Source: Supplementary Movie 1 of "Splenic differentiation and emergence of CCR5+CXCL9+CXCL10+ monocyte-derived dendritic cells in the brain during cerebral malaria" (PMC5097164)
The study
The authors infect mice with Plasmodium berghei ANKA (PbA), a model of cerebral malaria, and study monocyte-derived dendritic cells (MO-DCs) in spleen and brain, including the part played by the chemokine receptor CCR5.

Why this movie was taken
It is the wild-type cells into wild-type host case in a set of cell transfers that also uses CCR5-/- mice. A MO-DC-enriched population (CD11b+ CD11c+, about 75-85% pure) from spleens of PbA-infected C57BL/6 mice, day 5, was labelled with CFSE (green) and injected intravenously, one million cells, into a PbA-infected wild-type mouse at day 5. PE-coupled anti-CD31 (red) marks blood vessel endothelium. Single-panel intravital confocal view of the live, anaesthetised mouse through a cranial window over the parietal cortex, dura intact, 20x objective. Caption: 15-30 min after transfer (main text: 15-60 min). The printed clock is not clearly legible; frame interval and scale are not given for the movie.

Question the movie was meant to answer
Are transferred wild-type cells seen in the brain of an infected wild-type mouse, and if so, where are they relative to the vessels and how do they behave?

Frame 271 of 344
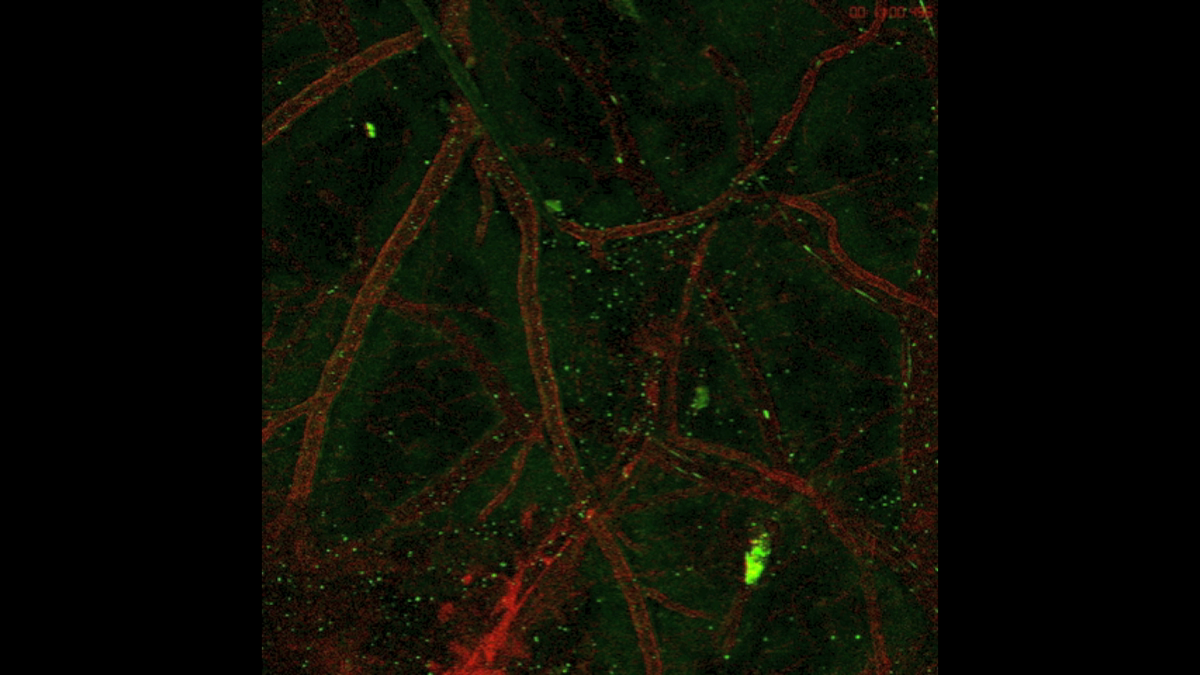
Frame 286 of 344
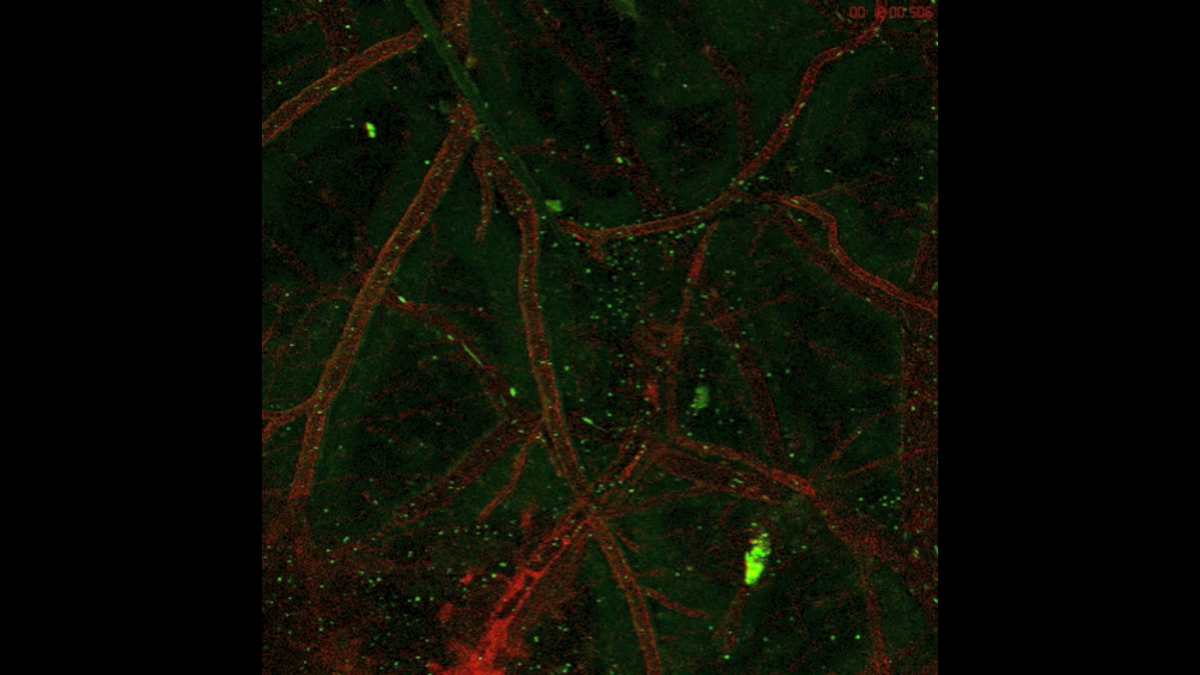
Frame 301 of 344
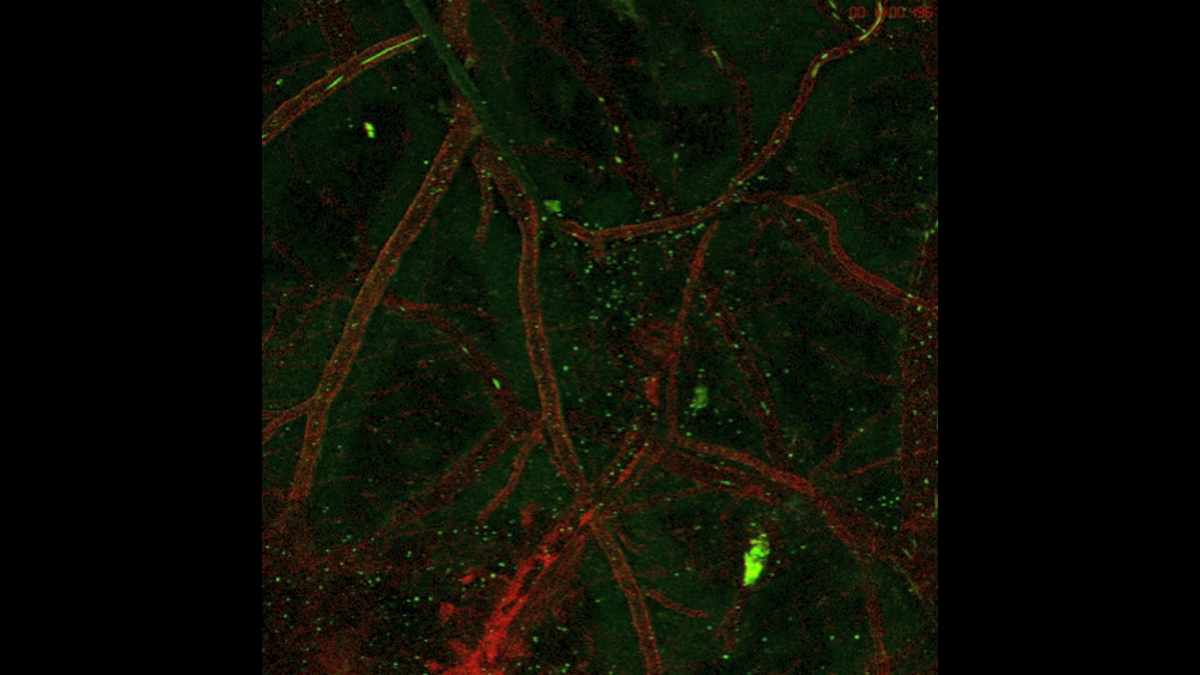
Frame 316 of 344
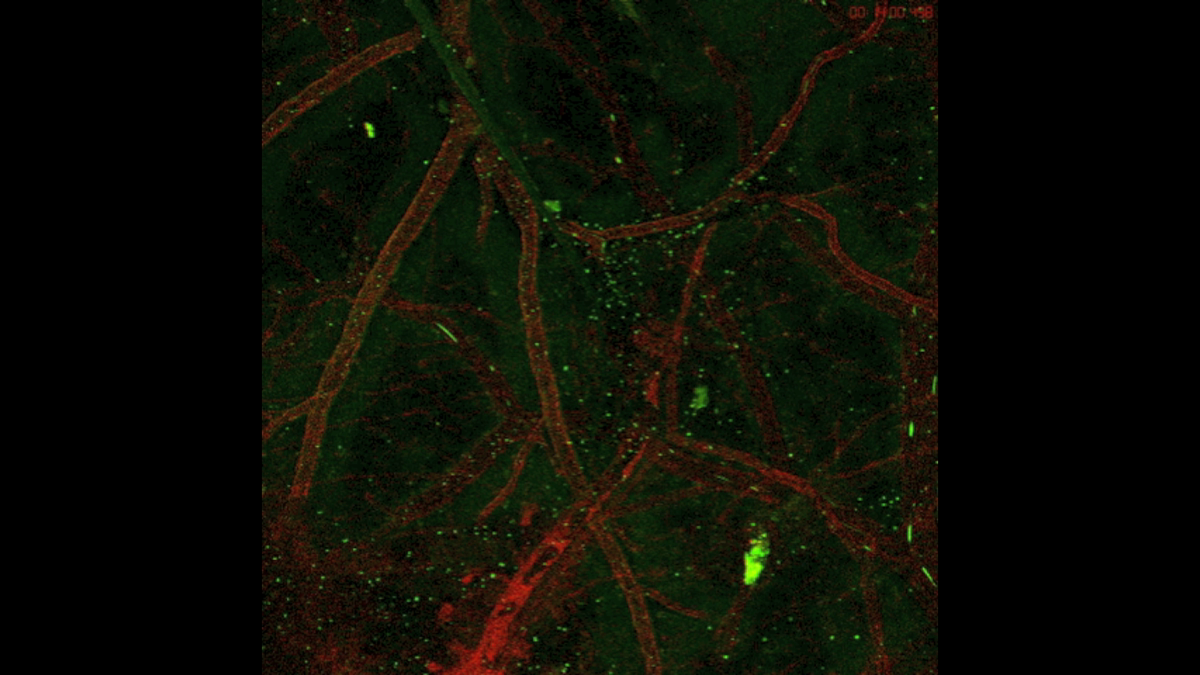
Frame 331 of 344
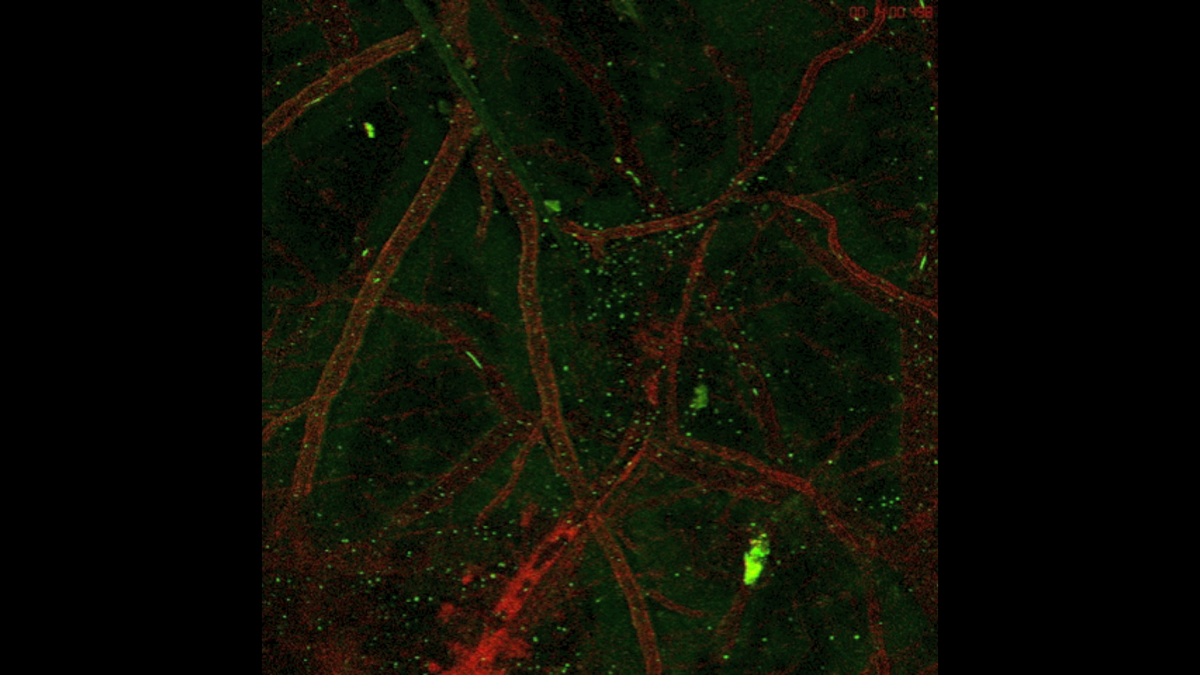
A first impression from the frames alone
CD31-positive material advances as a coherent front toward a vessel junction. In the frames, two CD31-positive strands become joined by a bridge (286). The bridge then moves toward the junction in three similar steps (301, 316, 331) and becomes a rounded cap enclosing dark gaps. Each step is a little under one width of the central vessel per minute. The isolated CD31 patch beside it and the fixed CFSE bodies stay put, so a focal shift alone is a poor explanation. The advance is far slower than the flow that clears streaking cells, and too fast for endothelial remodelling. My inference is loose material in a sluggish vessel or against a wall: platelet, leukocyte or antibody aggregates, a thrombus being extended or pushed, or leaked label spreading beside the vessel. If it lies in the lumen, it could mark local congestion, a recognised concern in cerebral malaria.

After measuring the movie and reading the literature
Clot-like red material creeps along a brain-surface vessel
In one vessel on the brain surface of one malaria-infected mouse, material stained by a vessel-marking antibody fills the space between the walls and appears to creep along it over minutes, most likely a loose clot whose cause cannot be told from the movie.

The movie was made to show where transferred green cells go. Its red antibody, against CD31, is meant to outline vessels. In one vessel, running from a dense red patch at the lower edge of the field to a junction with the central vessel, red material gathers between the walls. What it is, what caused it and whether it lies in the lumen cannot be tested here: there is no platelet, fibrin or plasma marker, no z-stack and no uninfected movie.

The filling is solid. The movie is 15 images one minute apart. Along the straightened vessel, strongly red lumen rises from 0 to 62 px, and mean red rises 1.75-fold, against 0.89-1.19-fold in 14 other vessel stretches from this and four sister movies. The event is therefore 1 of 15. Walls and neighbouring tissue stay still, so focus drift is a poor explanation.

The motion is weaker. In the last four images a bridge steps 20, 18 and 17 px toward the junction, about two thirds of a central-vessel width each minute. Chance gives as good a track in 2-3.5% of random placements, judged after the fact. A backward track fits less well but is not excluded, and earlier shifts are irregular. "Coherent front" holds at most for the final three minutes.

Loose clot material in the lumen is the best reading. CD31 is carried by platelets and leukocytes, and the antibody was injected before the skull was drilled, so a fresh clot would take up the label. Spread beside the vessel, or separate deposits coming and going, remain possible. Green bodies near the patch become fewer than in the middle of the movie, but not than at its start, and those beyond the junction do not decline. Neither displacement nor blockage is shown.

Dense red masses in Movies 2 and 3 and a deposit growing in place in Movie 6 fit repeated surgical injury, without proving it. No other movie shows an advance. Files s5 and s6 are the same recording, so there is one fewer independent field than listed.

The text, figure and supplement passages I read do not mention the event. The nearest known behaviour is platelet-neutrophil aggregates sloughing off in inflamed brain venules. In this malaria model platelet clusters were stationary, and the window edge was avoided because of surgical artefacts; occlusion was not seen, and flow was normal at day 5.

The change is real, a clot is likely, and a malaria-specific event is possible but unproven. A platelet label, a plasma dye and sham-operated uninfected mice would decide.

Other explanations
1. Malaria-driven thrombus or congestion (a cause, part of the 0.6 above; about 0.2 overall). For: focal platelet arrest occurs in experimental cerebral malaria. Against: complete occlusion was not seen, and venules showed no flow change at day 5, in a study using CBA/CaJ mice; day 5 is the day imaged here. Untested: uninfected mice.
2. Antibody or blood spreading in a perivascular or dural space beside the vessel (about 0.2). For: the dense patch is diffuse; the dura is intact; no plasma dye. Against: sharp bridges and gaps confined between two strands; the strip alongside does not shift.
3. Independent deposits appearing and vanishing, with no travelling object (about 0.15). For: irregular shifts in most image pairs and competing tracks, one backward. Against: the 0.8 px residual of the forward track and growing filled length.
4. Focus drift over a fixed wall (about 0.05). Against: walls and neighbours stable and 14 controls unchanged. Single plane or projection is not stated.
5. Endothelial remodelling (below 0.01): too fast.

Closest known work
Nearest: PMC3176312 (opened). In LPS-treated mouse brain venules, platelets adhere and form unstable aggregates with neutrophils that slough off. Same: live brain-surface vessels and dynamic aggregates. Different: specific platelet label, LPS, and no minute-by-minute advance along a vessel in the passages read. What is left as new: one unreported example, seen with anti-CD31 alone, in a PbA-infected mouse at day 5.
PMC3486917 (opened): stationary platelet clusters on venule walls with flow preserved in PbA mice; imaging kept to the window centre to avoid surgery-related artefacts at the edge.
PMC4256476 (opened): leukocyte arrest narrows venules; no complete occlusion; no flow change at day 5.
PMC11358028 (opened): antibody-triggered platelet thrombosis advancing within minutes in the superior sagittal sinus; different trigger and vessel.
PMC4102563 (opened): monocyte behaviour in PbA mice; occlusion described as rare.
PMC3074458 (opened): cranial window method in PbA mice.
PMC4222339 (abstract only): venous efflux model.
Passages, not whole papers, were read.

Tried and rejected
- Splice, display or mean-level jump: none beyond one held image per minute.
- xy drift: sub-pixel in red, at most 1 px in green. Saturation: none in the patch.
- One coherent front through all 15 images: rejected; shifts vary from -40 to +24 px.
- Unique forward direction in images 12-15: favoured (residual 0.8 px) but a backward track (4.5 px) remains; 5-image ordering test weak, 8 of 120.
- CFSE bodies displaced by the plug: p = 0.011 against images 5-9 but p = 0.20 against images 1-4; not claimed.
- Vessel blockage: not supported; downstream CFSE counts unchanged.
- Same event elsewhere: 0 of 14 other stretches. Movies 3 and 6 have red deposits that change, none travelling along a vessel.
- Direct literature on anti-CD31 labelling of moving thrombi in malaria brain: none in the search results.

